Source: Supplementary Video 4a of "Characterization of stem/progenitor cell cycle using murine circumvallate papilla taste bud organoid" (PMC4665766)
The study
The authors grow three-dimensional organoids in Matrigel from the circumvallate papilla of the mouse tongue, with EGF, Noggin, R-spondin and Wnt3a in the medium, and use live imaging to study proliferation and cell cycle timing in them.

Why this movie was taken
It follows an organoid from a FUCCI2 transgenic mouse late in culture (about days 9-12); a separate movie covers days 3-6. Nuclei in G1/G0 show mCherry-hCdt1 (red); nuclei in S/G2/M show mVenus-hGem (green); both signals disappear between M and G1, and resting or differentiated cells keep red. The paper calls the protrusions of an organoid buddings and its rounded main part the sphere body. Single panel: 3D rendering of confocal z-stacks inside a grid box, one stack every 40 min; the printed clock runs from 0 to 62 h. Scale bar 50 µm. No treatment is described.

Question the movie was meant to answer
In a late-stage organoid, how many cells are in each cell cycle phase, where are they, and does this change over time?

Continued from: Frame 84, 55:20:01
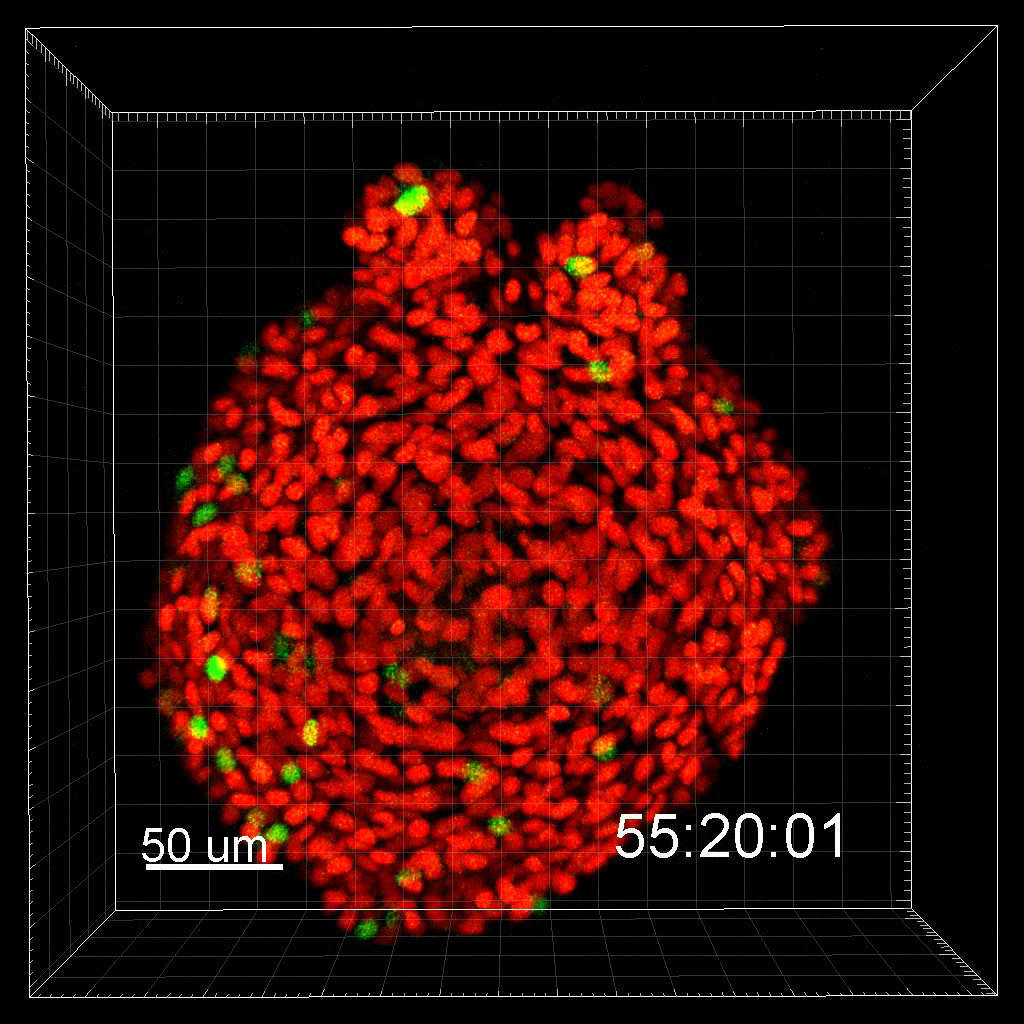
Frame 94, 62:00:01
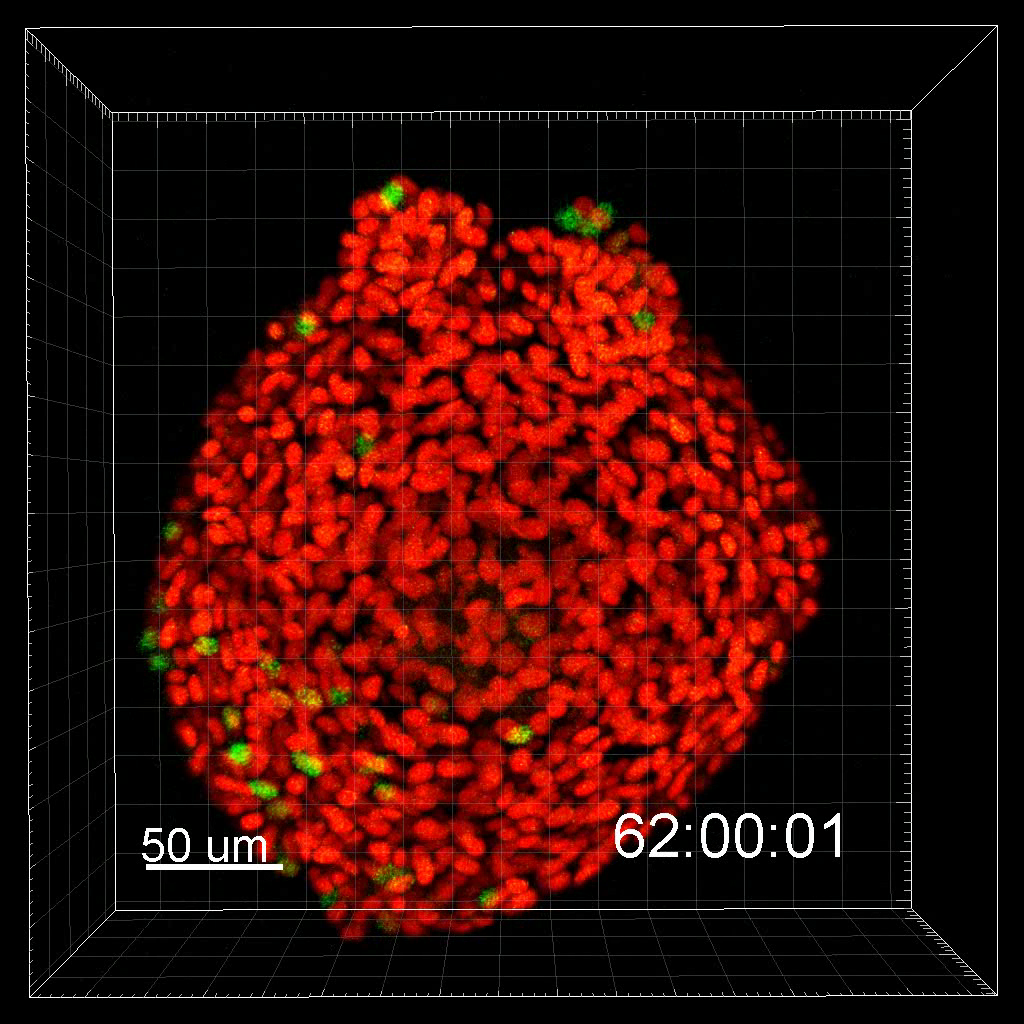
The buddings complete one small round of S/G2/M and start another, while most of the organoid stays in G1/G0. Three hGem-bright cells, at the left budding's tip and in the upper part and base of the right budding, lost their bright nuclear signal by 56:40, probably by dividing. Where the left-tip cell had turned diffuse at 56:00, two small, faintly labelled nuclei lay side by side at 56:40; they may be its daughters. The right base cell had begun switching near 50 h, so its detectable hGem phase lasted about 6 h; slow reporter build-up could make S/G2/M longer than that.

A cell on the right budding's outer side gained hGem from about 56 h, brightened until 61:20 and lost the signal by 62 h. A hGem cell emerged at the left tip from about 57:20-58:00, and several gained signal together at the right tip from about 58:40. The lower left flank still cycles, but its upper part has largely emptied.

The organoid's width has barely changed, and the buddings look slightly shorter, perhaps through rearrangement. Compared with the start, the cycling pool is far smaller, about 5% of visible nuclei against almost 40%, scattered and constantly renewed; persistent hCdt1 alone still cannot distinguish differentiation from a long G1.

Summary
This organoid grows from taste progenitors kept cycling by Wnt3a, R-spondin and EGF with Noggin. SCF-Skp2 removes hCdt1 after S-phase entry and APC/C removes hGem from late mitosis, so FUCCI2 shows cells entering and leaving proliferation. At 0 h, S/G2/M cells filled the margins and buddings and also overlay the body. hGem peaked in the left flank at about 2-4 h; by 8 h many marginal cells had passed into G1, probably through mitosis, and from 8 to 16 h the mid-body lost more than half of its hGem nuclei. The organoid grew from about 205 µm across to roughly 260 by 285 µm by 31 h, nearly doubling its outlined area, then stayed near that size while a small cycling pool turned over. The upper buddings cycled in rounds: the right one, mostly hCdt1 from about 23 h, re-entered S phase at about 36 h, emptied soon after 46 h and restarted from 48 h. Cells of the upper left budding circled it together for much of the first half. The left flank cycled throughout. Single hGem nuclei repeatedly became large, dim and diffuse and then vanished, consistent with mitosis, though daughters were at best suggested.

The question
The movie largely answers this. In projection, hGem nuclei fall from almost 40% of those visible at 0-5 h to about 29% at 8 h, 18% at 16 h, 10% at 24 h, 8% at 31 h and 5% at 62 h, with small rebounds near 41 and 47 h; G1/G0 cells become the large majority. At 0 h hGem cells favour the margin and buddings. By 62 h they are mostly on the lower left flank, with a few at budding tips and the lower margin, and almost none in the upper or right body. Surface and deep cells overlap in the projection, but the study's optical-section movie of this organoid separates them: within 25 µm of the surface lie about 72% of hGem but 23% of hCdt1 nuclei at 0-4 h, and about 87% against 35% at 39-48 h. Cycling is therefore an edge property, and hGem nuclei over the mid-body probably lie on the near surface. Counts are approximate, far-side cells are probably missed, and hCdt1 cannot separate G1 from G0.

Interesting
First, neighbouring cells often entered and left S/G2/M within hours of each other (left flank 2-8 h, upper right budding 36-46 h, three body cells at 45-46 h). Shared ancestry, local signals or medium changes could explain this. I am moderately sure of the waves but unsure of the cause; tracking clones with multicolour labels and logging medium changes would test it.

Second, the upper left budding rotated at about 20° per hour between roughly 16 and 31 h, became irregular and had stopped by about 45 h, as the organoid quietened. The authors' cell tracks loop around the same budding. The rotation is certain, its purpose unknown; in mammary acini rotation has been linked to building tissue shape (PMC4686989). Blocking myosin or integrins and watching budding shape and cycling would test it.

Third, the organoid rounded up: the upper left bulge flattened, the lower buddings merged by 39 h and the right-hand budding had largely sunk into the body by 62 h, while body nuclei became flattened in concentric arcs. Mouse lingual organoids form such layers, with proliferating cells outside and flattened, keratinised cells in the centre (PMC4783902), so this body may be stratifying as its inner cells differentiate; rising tension could add to it. The shape change is certain but the mechanism is a guess; keratin staining and membrane-labelled tracking would test it.

Fourth, the lower left flank kept cycling while similar margins on the right quietened. It could hold longer-lived progenitors or simply receive more growth factor or be imaged better. I am moderately sure of the asymmetry; EdU, Lgr5 and keratin staining of whole organoids would test it.

